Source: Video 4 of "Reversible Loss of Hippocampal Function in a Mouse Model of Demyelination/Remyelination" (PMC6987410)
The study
The authors record hippocampal neurons in mice before, during and after a diet containing cuprizone, a copper chelator that damages oligodendrocytes and is used to model demyelination and remyelination. They use slice electrophysiology and repeated two-photon calcium imaging in living mice through a window implanted over the hippocampus.

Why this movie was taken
It is a control recording of spontaneous activity in hippocampal area CA1 of mouse 5, a female on normal diet throughout, 6 days after the start of recording. The mouse is transgenic (Thy1-jRGECO1a line GP8.31): projection neurons, including CA1 pyramidal cells, express the red calcium indicator jRGECO1a, brighter when calcium rises, with signal mainly in the cytosol and weaker in the nucleus. The mouse is lightly anaesthetised (isoflurane plus chlorprothixene); no stimulus is given. Single greyscale panel, one field of view, two-photon excitation at 1100 nm. Acquired at 30 Hz, with pairs of frames averaged for analysis. The printed clock runs from 0.20 to 199.73 s. No scale bar is visible in the frames supplied.

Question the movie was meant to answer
What spontaneous calcium activity do CA1 neurons show in a mouse on normal diet, in which cells and when?

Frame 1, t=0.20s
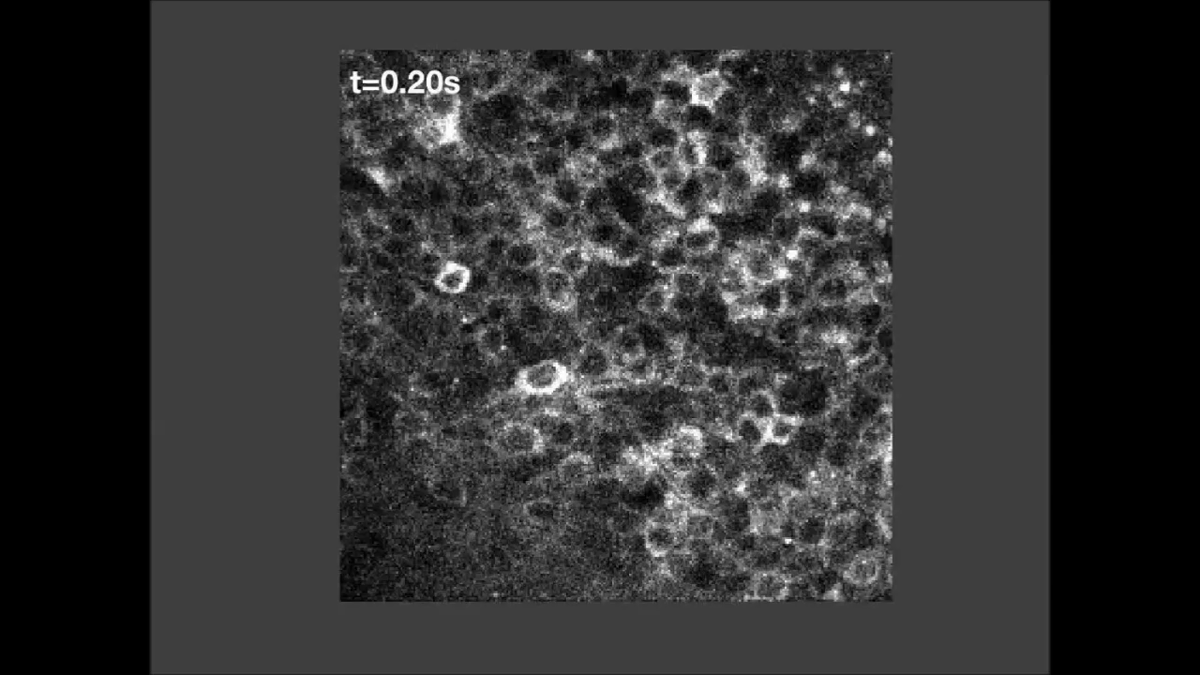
The system is the CA1 pyramidal layer of a living hippocampus, a sheet of tightly packed projection neurons that integrate input from CA3 and entorhinal cortex and send the output onward. When a pyramidal cell fires, especially in a burst, voltage-gated channels admit calcium, which jRGECO1a binds and reports as a rise in fluorescence. The rise is fast, and the fade as pumps and buffers clear the calcium is short: in visual cortex of this mouse line the signal halves in about 0.14 s, against about 0.39 s with viral expression (PMC6181368), so a signal that lasts longer suggests repeated spikes. With no stimulus and light anaesthesia, this recording asks which cells fire on their own, and when, while their myelinating oligodendrocytes are unchallenged by cuprizone.

Most neurons appear to be at low calcium now: their somata form faint cytosolic rings around dark nuclei, from which the indicator is kept by its export signal. Two well-separated cells have far brighter rings, one small and round, the other larger and oval with tapered ends. They may be caught in calcium transients, but strong indicator expression or chronically raised calcium would look the same in one frame; a decay would favour firing. The brighter clusters elsewhere are equally ambiguous. Few somata are resolved in one corner, where the optical plane probably leaves the curved cell layer. Compact bright specks among the cells could be neurites in cross-section or indicator accumulated in lysosomes, which is known in this line (PMC6181368).

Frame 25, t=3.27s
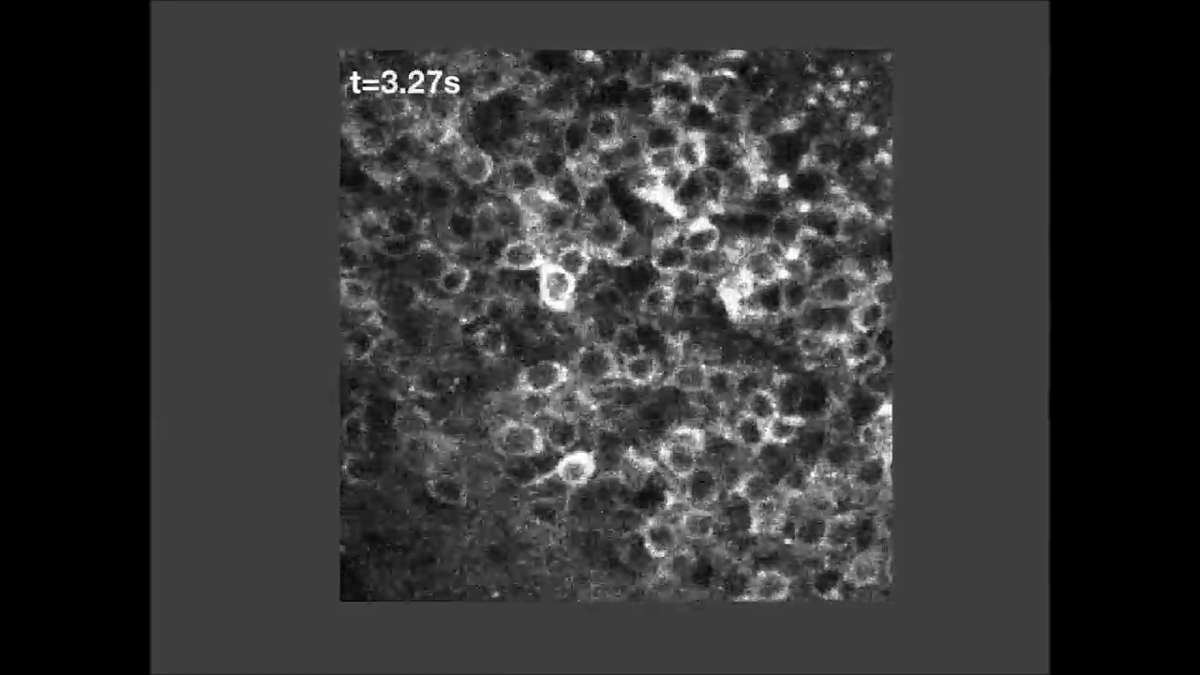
Individual pyramidal cells are firing in turn, not the layer as a whole. The two conspicuous somata from the start were in calcium transients, which settles the earlier ambiguity. The small round cell dims to near its neighbours' level within about a second and stays there, while the oval cell fades, brightens again by 1.67 s and has fallen once more by 3.27 s, probably two bursts with calcium clearance between them.

Other cells take over: a central soma that was faint until 1.67 s is bright at 2.07 s, sags slightly and is brighter again now, suggesting repeated firing. A wedge-shaped profile rises by 1.27 s and stays high. Nearer the poorly resolved corner, another soma has lit up since 2.87 s, along with a thin process that is probably a proximal neurite filling with calcium. Most adjacent cells stay dim, so the activity looks sparse and staggered, arguing against a shared brightness change or movement of the tissue.

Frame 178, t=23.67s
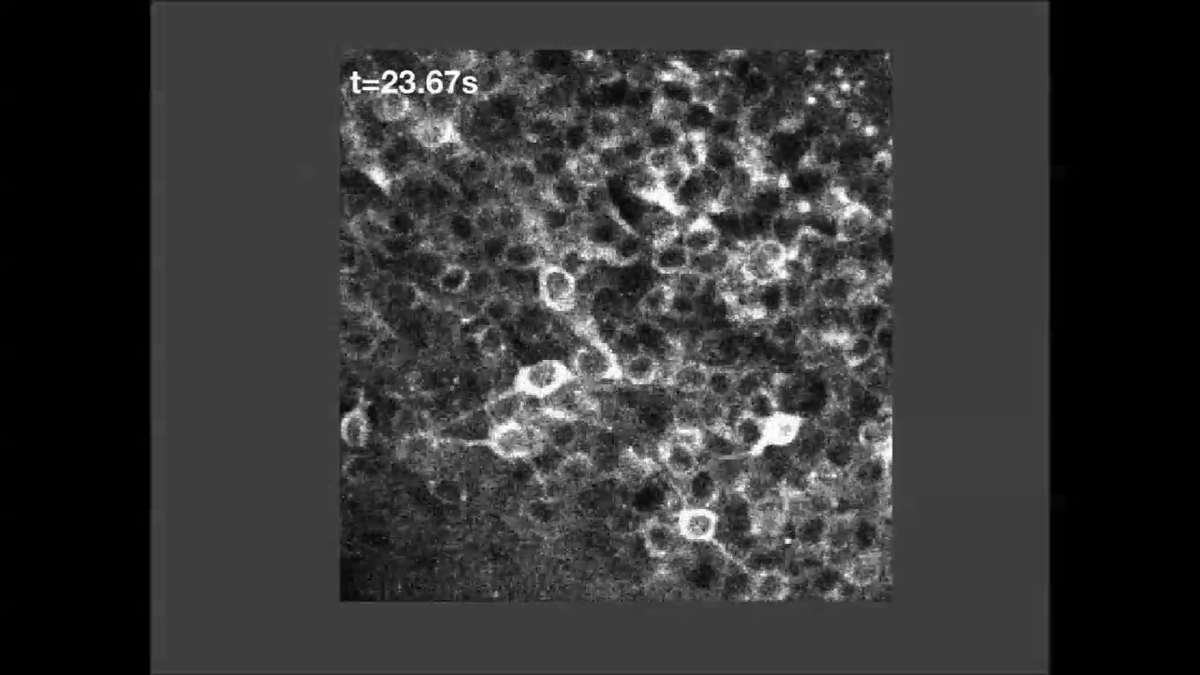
Firing passes between scattered pyramidal cells for most of this interval, then several fire close together. The two somata lit at 3.27 s have faded by 6.87 s. At 13.27 s a lower soma is intense, with a smaller flare beside the wedge-shaped profile; that soma is dimmer by 16.87 s, when one beside the central soma is bright. The wedge stays brighter than its surroundings but rises and falls, low near 8.9 and 20.1 s and high again by 9.7 and 21.3 s, so its brightness is episodic, probably repeated bursts.

The layer is quieter at 20.47 s, but by 23.67 s at least five separated somata are bright together, including the central one again and the oval cell that burst early on. Thin processes joined to some of them are visible, probably dendrites loaded with calcium by strong bursts. These five brighten within the same 0.4 s, so slow clearance of staggered bursts is not enough to explain the overlap. Shared input could recruit them, perhaps a CA3-driven population burst, though with so many independently active cells chance could also line them up. Most neighbours stay dim with nuclei still outlined, so a general brightness rise is unlikely.

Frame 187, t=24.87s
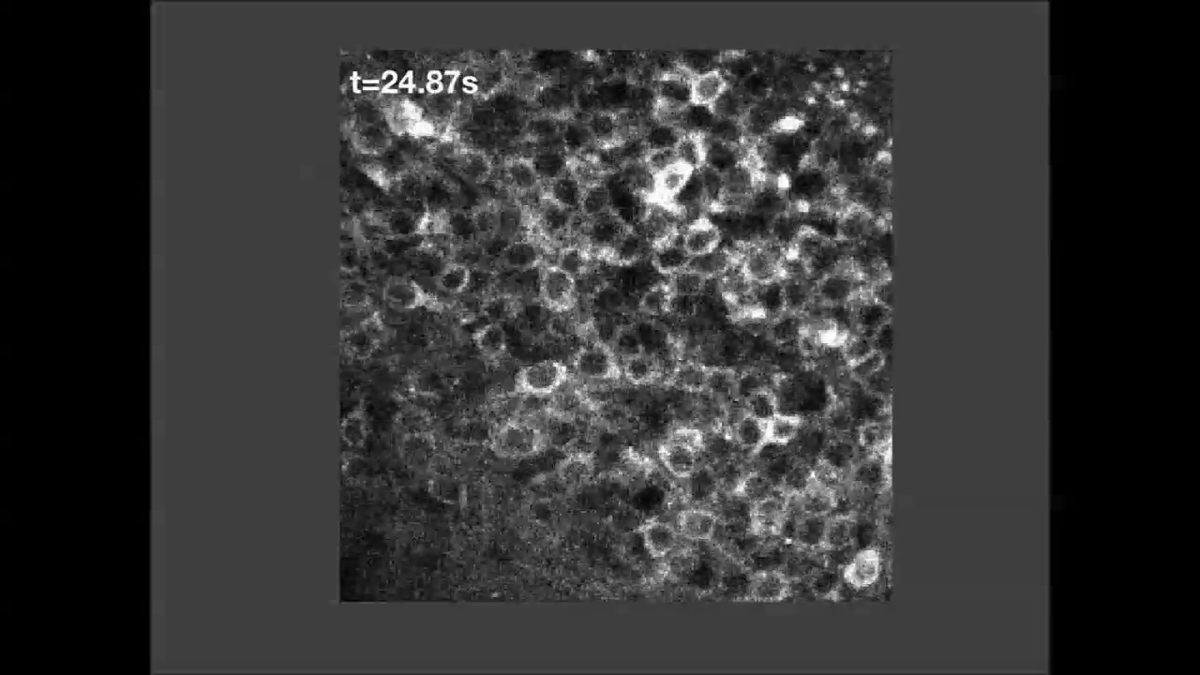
The group of pyramidal cells active together at 23.67 s is clearing its calcium, while firing moves to other cells. The round soma with a fine process dims sharply within 0.4 s, and a soma that had looked uniformly filled shows its dark nucleus again. The oval cell stays strong at 24.07 s and is still above its neighbours now. Those unequal declines probably reflect different burst lengths or timing, so the group may have fired close together rather than in exact synchrony.

A thick process near the central soma, probably a proximal dendrite, peaks at 24.07 s and soon fades. A soma at the edge of the field lights by 24.07 s and is dimming now. A small soma with two fine processes flares at 24.47 s and has largely faded 0.4 s later. By 24.87 s a bright soma has appeared against the wedge-shaped profile, which may be part of that cell, and several more are lit elsewhere. This rapid turnover favours scattered, sequential recruitment over a layer-wide burst.

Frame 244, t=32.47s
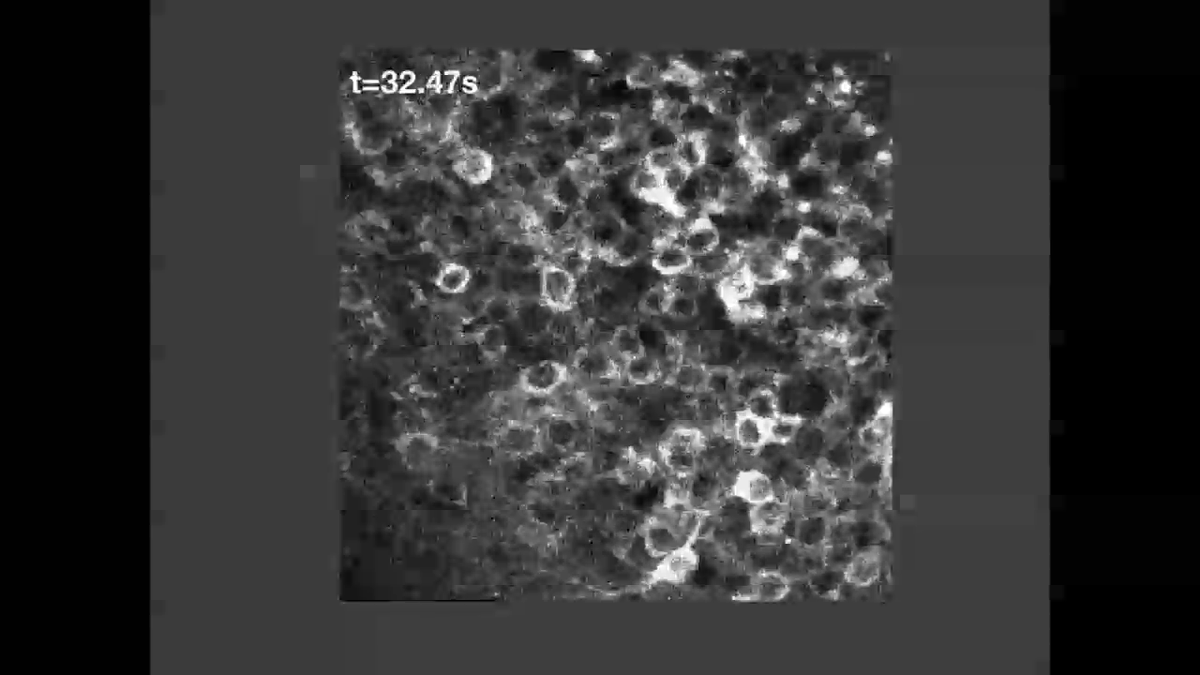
Pyramidal cells fall into a brief lull, then different small sets of them fire again, with some reusing the same cells. The bright soma by the wedge-shaped profile is a dim ring by 26.07 s, and few cells stand out at 27.27 s. The wedge outlasts that soma and is strong again now, so it is probably a separate cell or process.

By 30.07 s the oval cell flares again, with calcium visible in its tapered processes, alongside an elongated soma that had been inconspicuous, a compact soma near the middle of the layer and a lower one; the oval and elongated cells drop sharply by 31.27 s. A small round cell lights at 28.47 s, dims, and is bright again now. Three touching neurons take turns: one at 28.47 s, a second from 30.87 s and a third from 32.07 s, each while the other two are dim or fading. Neighbours that shared all their input would be expected to fire together, so each cell's own excitation and local inhibition probably decide when it bursts. Several others have just lit, including one with a thick process, probably a proximal dendrite.

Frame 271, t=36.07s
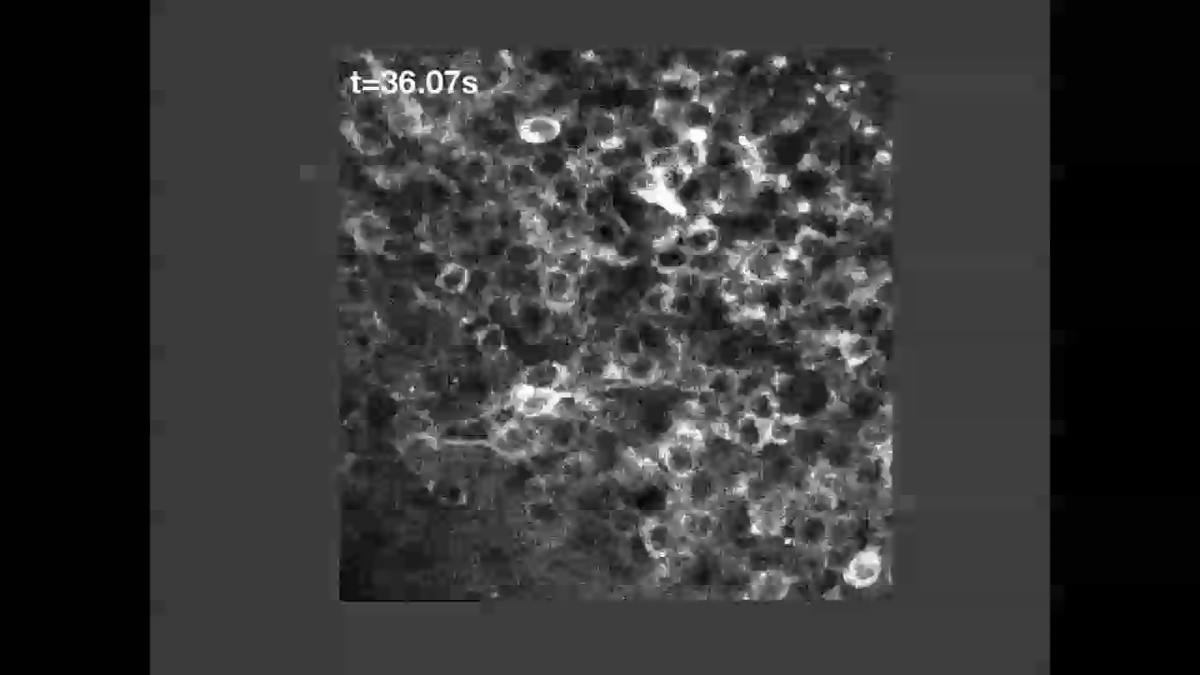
Pyramidal cells burst in overlapping turns, fall quiet, and then a fresh scattered set fires. The soma with the thick process has lost its signal by 33.27 s. By then a different round soma has flared, fading within 0.4 s, and of two touching cells lower in the layer, the second is now the brighter, another case of neighbours bursting at different times. The small round cell dims at 33.27 s, is bright again at 33.67 and 34.07 s, then decays, so it probably fired again. A larger ring-shaped soma instead stays bright from 33.27 to 34.07 s, perhaps a longer burst.

The wedge fades while a soma beside it is lit at 33.67 and 34.07 s, then returns strongly at 36.07 s, supporting two separate sources. Activity is sparse at 35.67 s, apart from a corner soma. Just 0.4 s later, an oval soma and a cluster below the central soma light, with a thin neurite visible nearby. Such abrupt onsets and slower fades fit spike-driven calcium entry followed by clearance.

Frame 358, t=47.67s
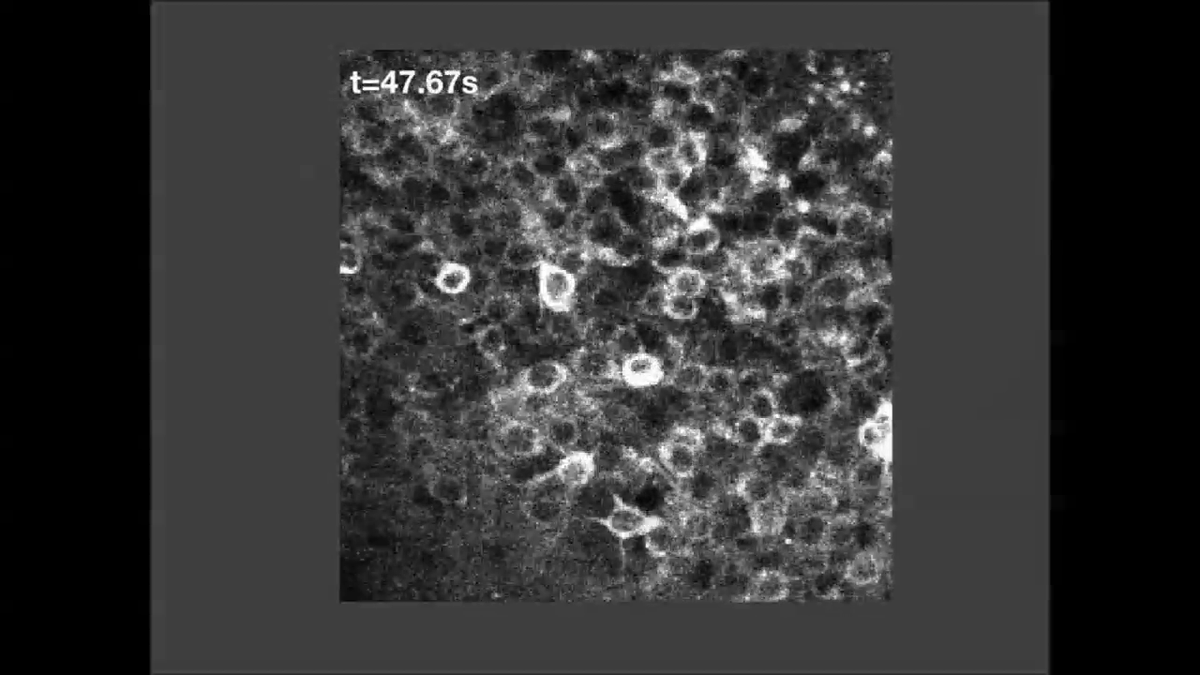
Individual pyramidal cells keep bursting on their own schedules, then several overlap. The oval soma and cluster lit at 36.07 s have cleared their calcium by 38.07 s, while a lower soma and its thin neurite stay visible until then and fade by 40.07 s. A large ring-shaped soma is bright at 38.07 s, dim at 40.07 s, partly raised at 42.07 and 43.67 s, and bright again now. A small round cell peaks instead at 40.07 s, fades by 43.67 s and also returns now. Other cells flare more singly, including one with a short process at 43.67 s and one beside the wedge at 45.67 s.

By 47.67 s at least six separated somata are lit together, two with thin processes that are probably calcium-loaded dendrites. Because the ring-shaped and small round cells peaked separately earlier, this is probably a shifting coalition, perhaps brought together by a shared CA3 volley or by chance overlap, rather than a fixed ensemble. Most neighbours remain dim.

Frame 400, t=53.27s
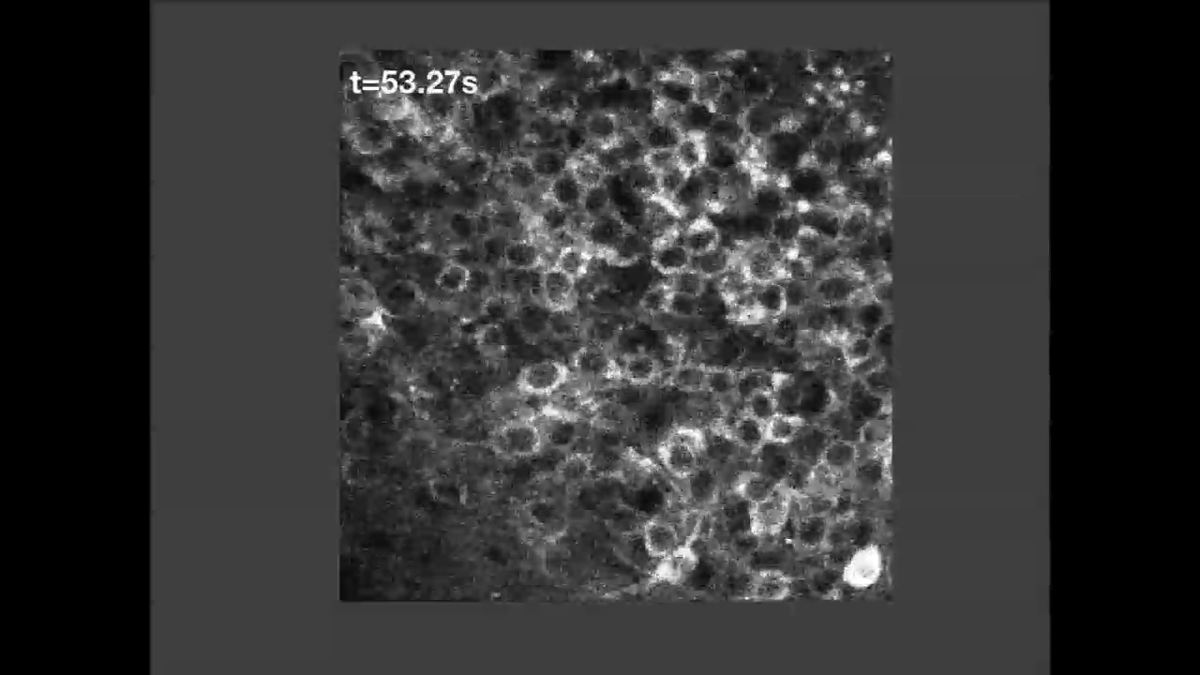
The pyramidal cells that overlapped at 47.67 s clear their calcium at different rates and do not reassemble as a group, which supports a shifting coalition over a fixed ensemble. By 48.47 s the central thick-ringed soma, the small round cell and the two lower somata with processes have faded sharply. One pear-shaped soma stays bright, sinks by 49.67 s and partly recovers at 51.27 s, probably after another short burst.

Firing then turns over in ones and twos: a tight cluster flares at 48.47 s and is down by 49.67 s, a lower soma peaks at 50.47 s, and an oval one rises by 52.47 s. By 53.27 s, a corner soma that was a dim ring 0.8 s earlier is intensely bright, its nucleus nearly hidden, suggesting a strong burst. Another lower soma lights with a thin process, probably a dendrite, as does a small cell near the opposite edge. Most neighbours remain dim, so recruitment is still sparse.

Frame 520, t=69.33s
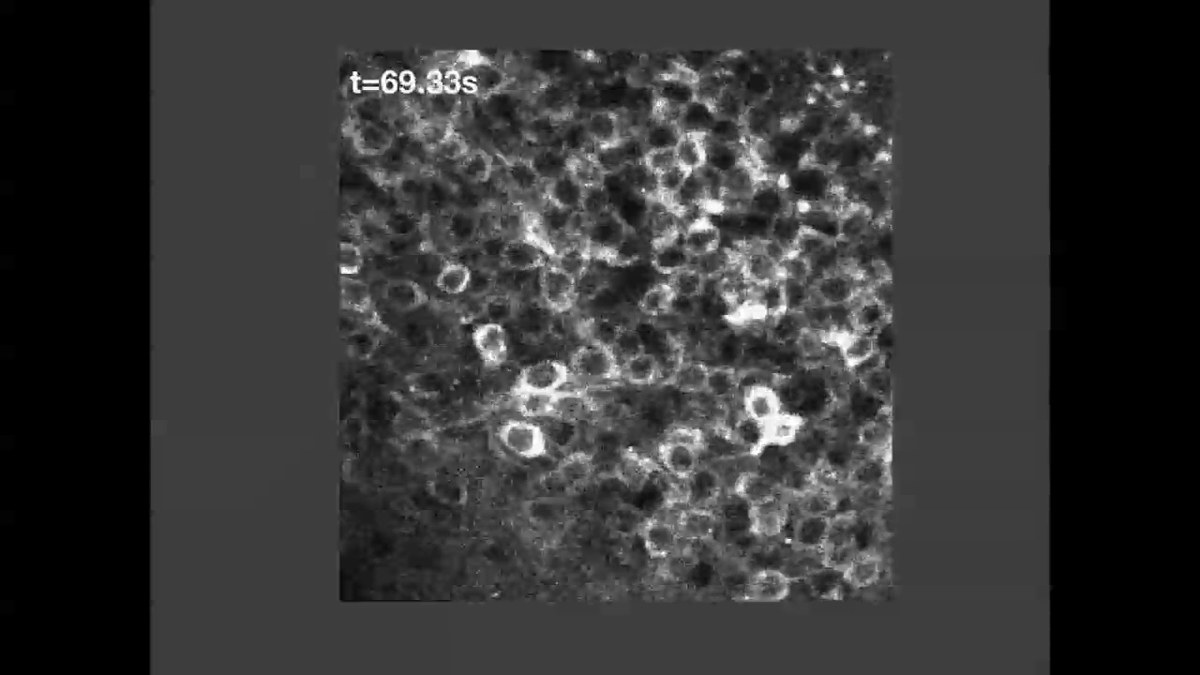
CA1 pyramidal cells pass through another round of scattered bursts, become quieter, and then many are alight together. The intensely bright corner soma has cleared its calcium by 56.13 s, when a soma with a flat, bright base and another near that corner are up; both are down by 58.53 s. The oval cell then peaks briefly. A small cell with a short process, probably a proximal dendrite, is bright at 58.53 s and stronger at 61.33 s, suggesting repeated bursts or a prolonged one. Two other somata stand out at 64.13 s, one with a short process.

After the quieter moment at 66.53 s, at least six separated somata are bright at 69.33 s, including the oval cell and a soma below it. They did not start at once: the oval cell is up by 68.13 s, the soma below it from 68.53 s, and the small cell only at 69.33 s, now with a touching neighbour that stayed dim during its earlier transient. Each of that pair shows its own nucleus, so both probably fired. Neighbours can therefore burst alone or together, perhaps depending on whether a shared CA3 volley overcomes local inhibition, although chance overlap remains possible.

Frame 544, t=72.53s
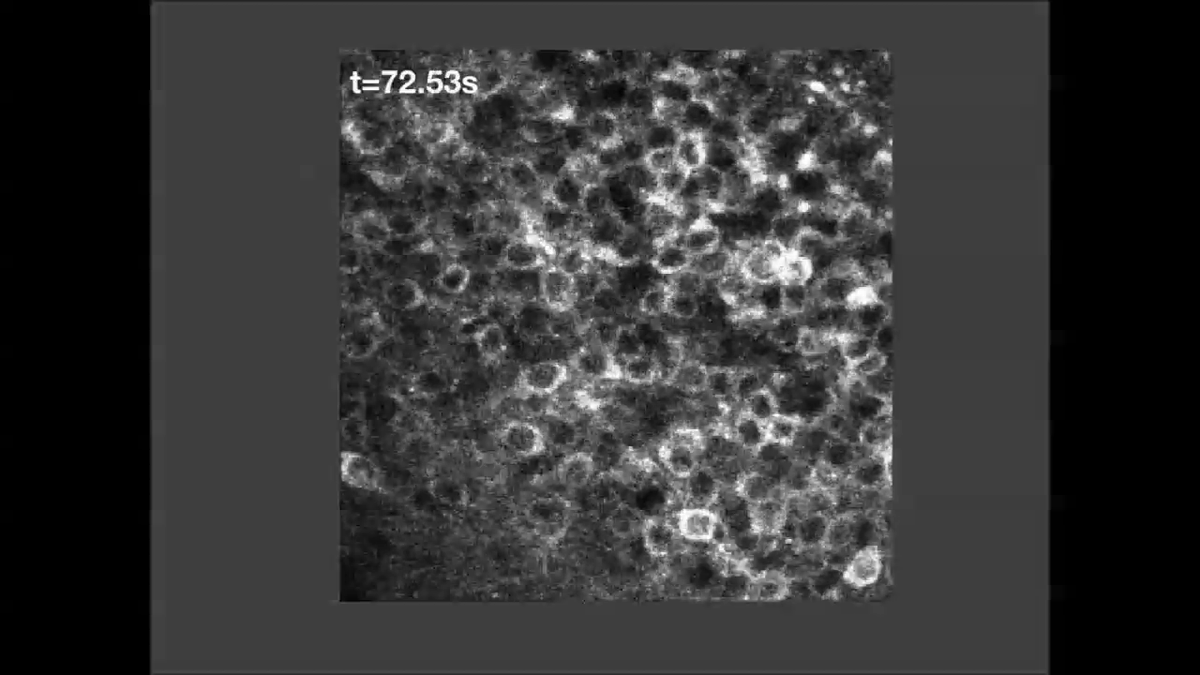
The pyramidal cells alight at 69.33 s clear their calcium within about a second, and a different scattered set takes over. The oval cell is already dimming at 69.73 s, while the soma below it fades more slowly. The touching pair is still strong at 69.73 s; by 70.53 s the partner with the short process keeps more signal, probably reflecting a longer or later burst rather than identical drive.

After a quiet spell around 70.93 s, a crescent-shaped profile flares alone at 71.33 s. A compact patch near the central somata follows at 72.13 s and mostly fades within 0.4 s. It shows no nucleus, so it may be a dendrite or the cap of a soma grazed by the optical plane. By 72.53 s a lower soma, a corner soma and a cluster on the opposite side of the layer are bright. None stood out at 69.33 s, further evidence against one fixed ensemble.

